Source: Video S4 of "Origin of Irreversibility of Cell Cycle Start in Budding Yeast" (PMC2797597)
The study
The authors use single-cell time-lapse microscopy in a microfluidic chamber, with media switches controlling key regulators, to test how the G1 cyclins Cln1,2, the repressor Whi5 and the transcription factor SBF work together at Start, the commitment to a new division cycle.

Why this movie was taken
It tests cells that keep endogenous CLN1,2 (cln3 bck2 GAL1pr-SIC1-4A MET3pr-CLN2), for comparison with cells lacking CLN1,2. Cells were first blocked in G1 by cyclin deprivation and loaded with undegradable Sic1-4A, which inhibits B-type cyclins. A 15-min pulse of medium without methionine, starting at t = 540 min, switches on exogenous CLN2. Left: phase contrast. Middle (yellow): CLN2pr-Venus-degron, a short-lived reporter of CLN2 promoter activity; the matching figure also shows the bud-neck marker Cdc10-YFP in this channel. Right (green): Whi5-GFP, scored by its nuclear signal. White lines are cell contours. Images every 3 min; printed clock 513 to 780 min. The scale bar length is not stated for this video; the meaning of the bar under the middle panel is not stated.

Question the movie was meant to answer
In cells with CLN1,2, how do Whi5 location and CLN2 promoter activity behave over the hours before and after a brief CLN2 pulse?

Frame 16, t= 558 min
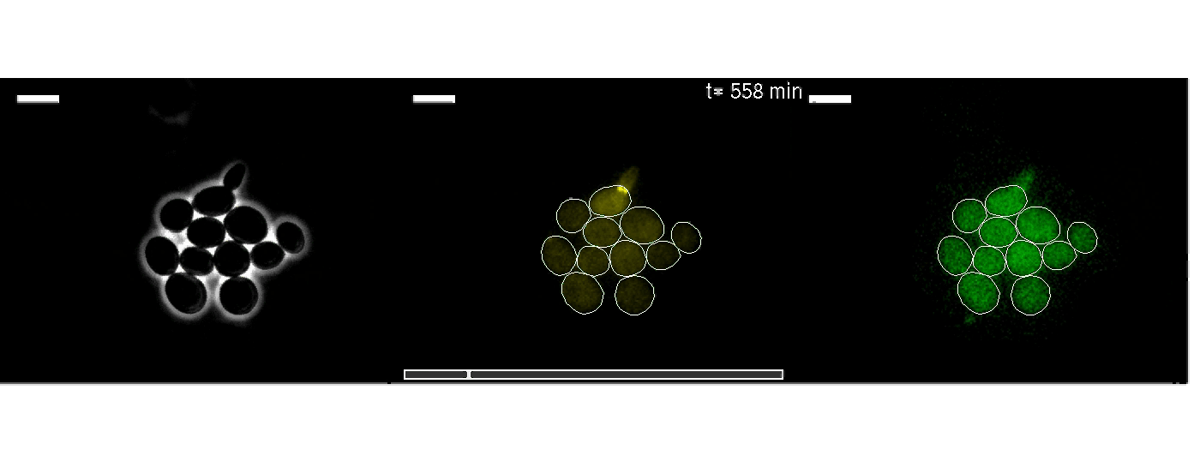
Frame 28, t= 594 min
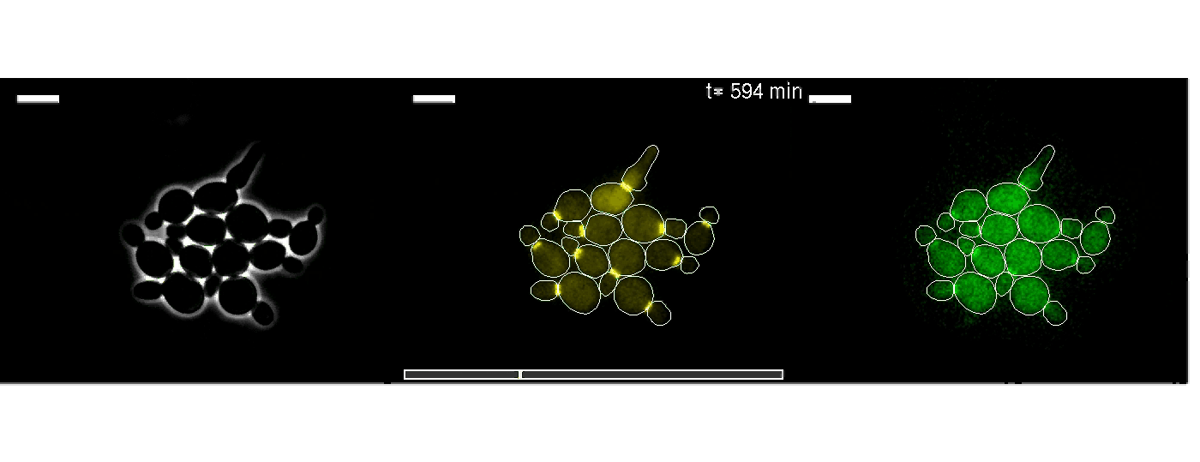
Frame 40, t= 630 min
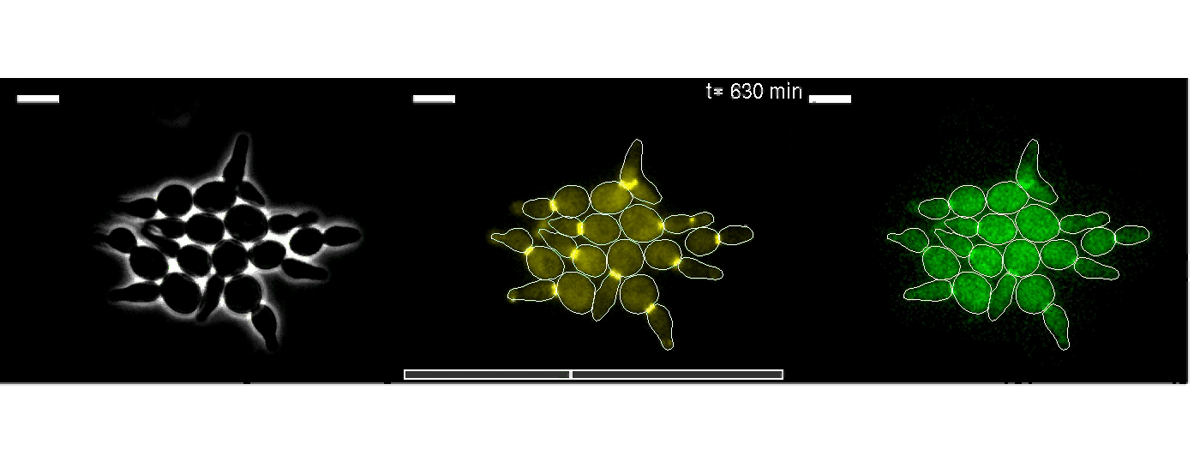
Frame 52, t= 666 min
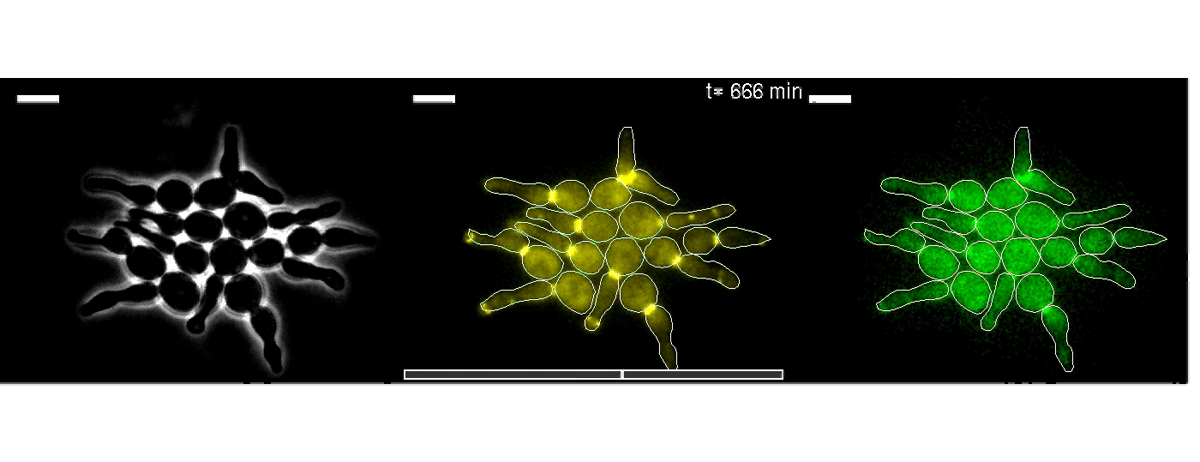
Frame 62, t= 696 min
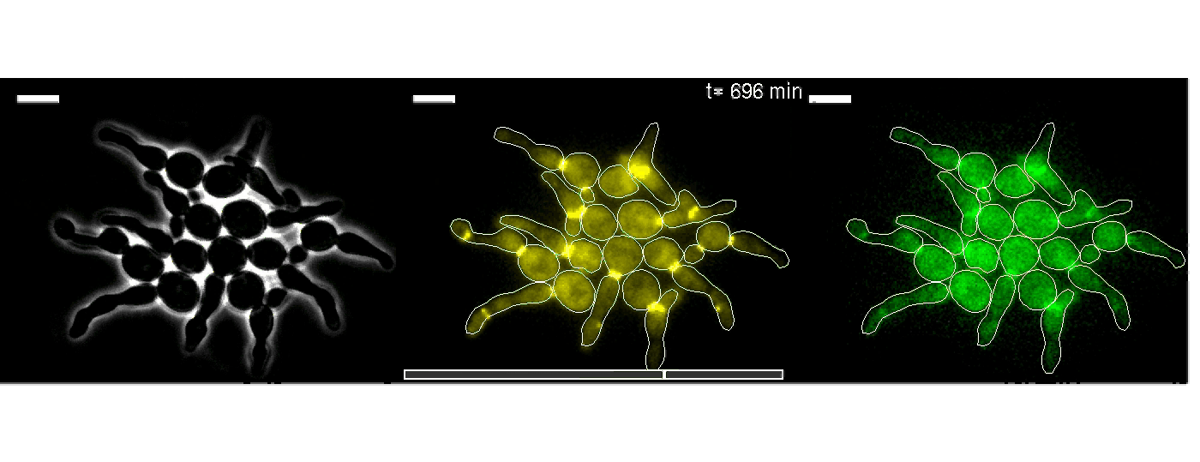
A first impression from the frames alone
First buds start rounded, then narrow into tubes, possibly as CLN2 promoter activity rises. Several pulse-triggered buds are round or oval from about 588 to 612 min, then send a narrower extension from the tip around 618 to 630, leaving a bulb and a waist. The change coincides with rising Venus. The early cell, already bright when its bud grew, makes a narrow projection from nearly the beginning. Cln-Cdk1 is known to favour apical growth. Inference: bud width may track the cell's current Cln level, so shape would be a readout of feedback strength, or each extension may be a first rebudding event at the tip. Low Clb activity alone does not predict the delayed narrowing.

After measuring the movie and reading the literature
Yeast buds start as bulbs, then grow tubes
In most outer yeast cells of one colony that can keep making G1 cyclin, the bud first swells into a small bulb and then grows a narrower tip, while buds in a colony without that cyclin feedback swelled and stalled until a second cyclin pulse.

What caused the shape change could not be tested directly: neither Cln protein nor active Cdc42 was imaged, and there is one colony per genotype.

What is seen is a change of shape. After a short pulse of Cln2, 7 of 8 measured buds of pulsed Sic1-4A cells began as small bulbs and later grew a narrower tip. The eighth, an inner bud with a poor outline, did not narrow, and two crowded buds were not measured. Phase images show the bulbs and tubes without the drawn outlines, which lag the tip by a few frames. The narrowing began between 609 and 633 min while the bulb stayed about as wide. Some tips widened again later.

One part of the first report fails. The early top cell was said to grow a narrow projection from the start. Its bud was oval for about 25 min before tapering, and its Venus was not raised when the bud appeared.

Does shape follow Cln? In the companion movie, without CLN1,2, 9 of 9 measured buds formed bulbs after the same pulse, then swelled and stalled. At matched length their tips were wider (median 15.25 against 11.5 px). A second pulse made 7 of 9 extend from the tip, with Cdc10 patches there just beforehand. However, only 3 of 9 became as narrow as the main-movie criterion asks. So Cln is well supported as needed for further tip growth, and less well for narrowness. One Figure 4C cell with continuous Cln2 makes a tube without a bulb, which fits a Cln dip during the bulb stage but proves nothing alone.

The claim that width tracks current Cln through Venus is not supported. Venus and length both rise with time, Venus does not order onset in 7 cells, and narrowing occurs at about 47 units in one cell and about 100 in another. A length or delay step that also needs Cln remains possible.

Tip rebudding is a serious companion: a septin patch precedes narrowing in 2 of 7 buds and coincides with it in about 2 more, but is later or unclear in 3.

The source paper already reports that CLN1,2 or continuous Cln2 sustains polarised growth and that growth stalls without it; Figure 4B displays the shape sequence without comment. G1 cyclin-driven apical growth is established. What is left is a modest new case: a within-bud shape sequence whose cause is untested.

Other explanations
(a) Tip rebudding with a new septin patch. For: in S3 tip patches appear at 720 min, just before protrusions at 726. In S4, by eye and by the tip-spot measure, a patch precedes narrowing in 2 of 7 outer buds (upper right, leftmost) and is present at about the onset, faint, in 2 (lower left, right). Against: it is clear only later in lower right (624-636 against 609) and far right (about 666 against 633), and not clear at onset in upper left. The automated measure can miss patches under the outline. Probability in at least some cells 0.5; in all 0.15. Compatible with the Cln reading. 
(b) Fixed age or length step that also needs Cln. For: the top cell and the pulsed cells narrow at similar length (about 38 against 31-39 px) despite twofold Venus. Against as sufficient: 9 of 9 S3 buds pass more than 90 min without tubes, several at this length. 0.35. 
(c) Low Clb alone: not sufficient, both movies have Sic1-4A; 0.05. 
(d) Focus or coarse outlines: affects timing and widths by a few px, but phase shows the shapes; 0.05. 
(e) Strain differences (bck2 present only in S4): the paper states identical results in bck2 cln1,2,3 cells, unpublished data; shape was not stated; 0.07.

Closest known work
Nearest: PMC2797597 (source; opened): same cells, same cause proposed (Cln sustains polarised growth); measures area ratio, not shape. Left as new: only the within-bud bulb-to-tube sequence (7 of 8 measured pulsed buds) and its absence after pulse 1 without CLN1,2 (9 of 9). 
PMC3760917 (opened, passages): states that G1 cyclin-Cdc28 promotes apical and mitotic cyclins isotropic growth, and that cdc34-2 cells, which keep Cln1,2 and Sic1, make multiple elongated buds; no single-cell bulb-to-tube timing in the passages. 
PMC2291192 (opened, passages): G1 cyclins and septins in bud growth; no pulse or feedback test in the passages. 
PMC13721752 (opened, passages): Cln2 overexpression elongates cells; no within-bud switch in the passages. 
PMC10120774 (abstract only): Cdk1 inhibition causes rebudding without cytokinesis. 
PMC13434654 (abstract opening only): G1 cyclin and polarity feedback; a lead only.

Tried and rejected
Venus threshold for narrowing: no rank relation in 7 cells, and the top cell does not fit. 'Narrow from the start' in the top cell: rejected in phase. The inner bud measured in a check did not narrow and was left out of the matched-length comparison because its outline merges with neighbours. Tip-spot detection excluded pixels near the outline, so frames were also checked by eye. Absolute Venus was not compared between movies. S1 and S2 were not opened: no Sic1-4A or CLN2pr reporter is listed for them. Eight literature searches found no report of this exact sequence; older or closed papers may be missed.

